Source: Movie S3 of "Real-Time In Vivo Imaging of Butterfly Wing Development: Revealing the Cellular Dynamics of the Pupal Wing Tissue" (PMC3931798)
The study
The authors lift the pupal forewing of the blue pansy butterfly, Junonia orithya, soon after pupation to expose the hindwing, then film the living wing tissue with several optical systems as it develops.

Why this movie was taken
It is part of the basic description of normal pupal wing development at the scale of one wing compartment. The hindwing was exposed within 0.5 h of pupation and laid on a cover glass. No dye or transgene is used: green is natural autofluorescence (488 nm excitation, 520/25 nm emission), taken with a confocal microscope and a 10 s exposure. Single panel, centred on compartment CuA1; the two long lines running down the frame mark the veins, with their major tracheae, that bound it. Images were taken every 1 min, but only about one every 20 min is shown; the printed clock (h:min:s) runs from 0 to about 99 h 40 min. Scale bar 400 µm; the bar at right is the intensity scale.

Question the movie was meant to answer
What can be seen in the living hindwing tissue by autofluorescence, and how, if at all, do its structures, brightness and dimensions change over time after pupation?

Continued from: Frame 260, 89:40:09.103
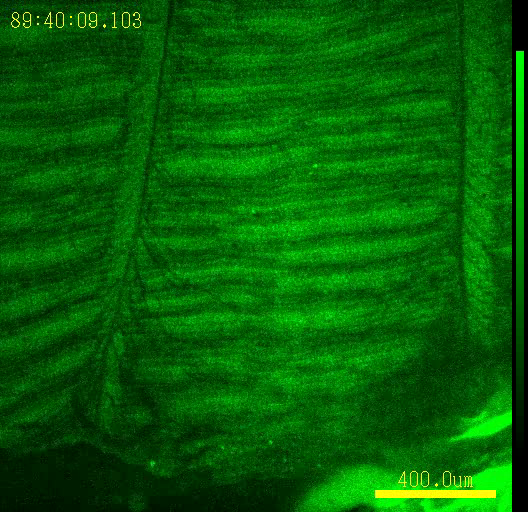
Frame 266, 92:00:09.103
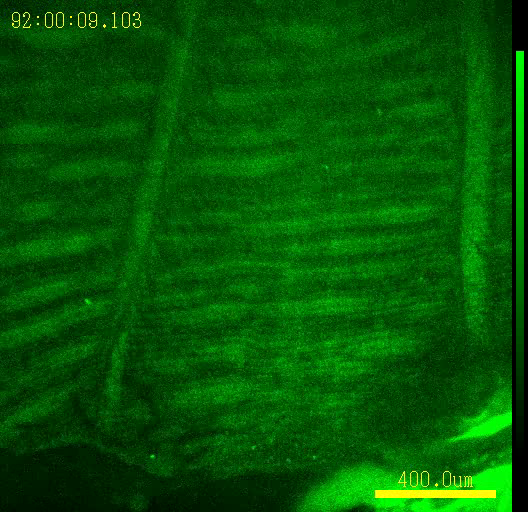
The scale-bearing wing surface probably settles back into view after the last pulse, and then another pulse begins. Until 91:20 the tissue dims gradually and fold contrast keeps falling, while fine rows, probably scale cells, become continuous across CuA1 without changing spacing. The presumed cuticle stays bright, so a shift in depth or falling tissue fluorescence fits better than lamp loss; bleaching remains possible.

Between 91:20 and 92:00 the rows and oblique tracheae disappear and the folds blur in place. The vein beside the neighbouring compartment loses its dark line, and a pale strip lies roughly 80 µm toward CuA1 near the wing base, with little shift at the margin. The other vein barely moves. Partial narrowing is plausible, as is a different vein layer coming into view.

The midline speck shifts with this vein through smaller swings and now by roughly 30 µm, supporting adhesion. Specks elsewhere come and go, so they may be mobile hemocytes.

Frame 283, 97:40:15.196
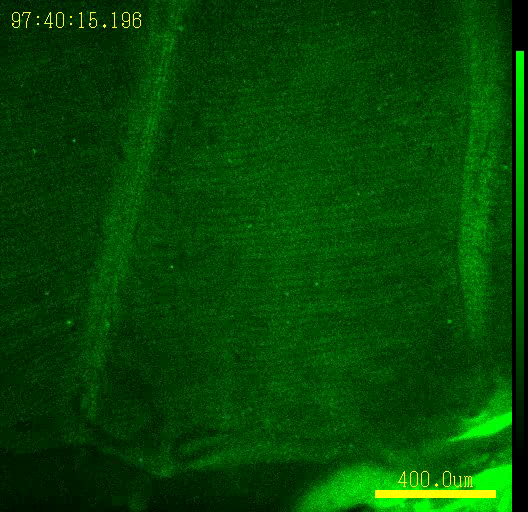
The wing blade relaxes from the 92:00 pulse, and then its scale-bearing surface probably becomes the main layer sampled as the folds flatten or pass out of depth. By 92:20 the vein beside the neighbouring compartment lies about 75–100 µm back toward that side, with the fine rows, its dark line and the oblique tracheae restored. Between further small pulses, both veins keep drifting that way until about 95 h, the nearer one more, so CuA1 gains another 1–2% in width and reaches its widest. The drift then reverses: by 97:40 both veins have moved about 10–40 µm back and the compartment has narrowed slightly. The long outward movement has stopped, as if the tissue had finished spreading or begun to recoil.

The broad folds fade gradually and are nearly gone by 97:40, while fine scale rows persist faintly across both compartments. A steady, growth-driven deepening of folds is therefore not supported to the end. The tracheae also fade, and the vein becomes a broad, diffuse strip, favouring a depth change over tracheal loss.

The blade dims while the presumed cuticle stays bright. Maturing scales might scatter light, or metabolic fluorescence might fall; bleaching remains possible. One speck beside this vein persists, fitting an adherent hemocyte or debris, whereas others come and go. The margin resolves into smoother curved strands.

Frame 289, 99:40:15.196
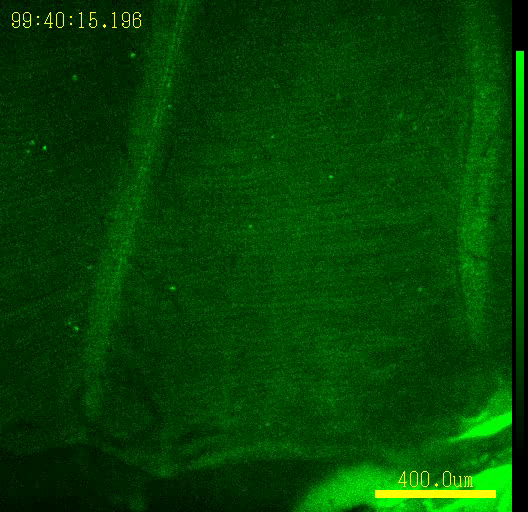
The wing blade keeps making small, reversible shifts, probably weak contraction pulses, while its scale-row architecture holds through the end of the film. At 98:20, and more weakly at 99:20, the vein beside the neighbouring compartment becomes a smoother strip without its thin inner lines and lies roughly 20–45 µm toward CuA1. Broad folds partly return across the compartment. Both times the lines reappear within 20 minutes and the folds weaken, so the folds were not lost by 97:40 but moved out of the sampled depth. The other vein scarcely moves, and the compartment's width changes by less than 1% over these two hours; the widening that built up between about 79 and 95 h is largely kept.

One mid-compartment speck stays in place, as an adherent hemocyte or debris would. Specks in the veins and neighbouring compartment come and go, perhaps hemocytes carried in hemolymph, though direction cannot be tracked.

The dimming slows but continues. Over four days, this autofluorescence reveals tracheae, veins, folds and ordered scale rows, and it shows the veins of CuA1 moving apart; depth changes still limit claims about growth or metabolism.

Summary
The pupal hindwing is an epithelial sac supplied by hemolymph and tracheae; its cells build ordered scale rows. At 0:00, gas-filled tracheae send comb-like side branches into CuA1. They fade by 25–44 h, probably by leaving the sampled depth, as the epithelium lifts or thickens; a shifting mottle between them, perhaps partly moving hemocytes, smooths out from 31 h. Faint transverse bands about 26 µm apart appear by 47–49 h and sharpen into beaded rows about 27 µm apart at 57–63 h and again by 70 h, probably as scale-forming cells align and then extend buds. Broader bands, 60–90 µm apart, appear from 77 h and are strong at 82:40, probably shallow folds. They fade by 97:40, then partly return. From 44:40 the blade repeatedly shifts and recovers (for example 46:00, 49:00, 60:00, 64:40, 75:20, 92:00), probably in contraction pulses. Between pulses the veins of CuA1 move apart, mostly from about 79 to 95 h, as one vein travels toward the neighbouring compartment.

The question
The movie answers this partly. Structures are clear: tracheae and the marginal band (0:00), scale rows (65:00), folds (82:40), and broad veins with persistent margin (99:40). Single cells are not reliably resolved. Tissue brightness rises about 30% in three hours, falls to a minimum near 35 h, roughly doubles by 52 h, peaks at 68–75 h, drops by about a fifth near 76 h, partly recovers by 83 h, then halves by the end. Steady bright cuticle argues against lamp loss, and the mid-film recovery against simple bleaching, yet depth and metabolism remain inseparable. Vein spacing at mid-length is roughly 940 µm at 0:00 and only about 7% more at 79:00. It gains about 150 µm by 95 h, then slips back slightly, ending near 1,165 µm. Frames between pulses agree on this trend, so the widening is real at the level of the veins. Epithelial expansion accompanies slow contractions in other butterflies (PMC6237780), but sliding, unfolding and different vein layers may contribute here, and wing area and thickness were not measured.

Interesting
1. Dim round spots lie just inside the marginal band from 0:00, and a dim patch about 250 µm wide appears on the CuA1 midline, 1.1 mm from the margin, from about 39 h. Organisers of marginal and eyespot patterns sit in hollows of this species' hindwing (PMC5240560), so both could be such sites. Confidence is low to moderate. Map them onto the adult pattern, stain for Distal-less, or ablate them.

2. The blade's shifts are reversible, and one vein often moves more than the other. Sustained widening follows more than a day of pulses, so contraction could move hemolymph or ease the tissue into a wider shape. Confidence is high for movement, moderate for contraction, low for cause. Film z-stacks every minute while tracking hemocytes, inhibit myosin, and test whether CuA1 still widens.

3. Folds cross the compartment at two to three times the scale-row spacing, and several are offset at the midline. They fade as the compartment reaches its widest, so sideways spreading may pull them flat. Epithelium growing under fixed cuticle may buckle, with veins and midline pinning it. Confidence is moderate for folds, low for cause. Take optical sections with a membrane dye, then cut veins or release the cuticle.

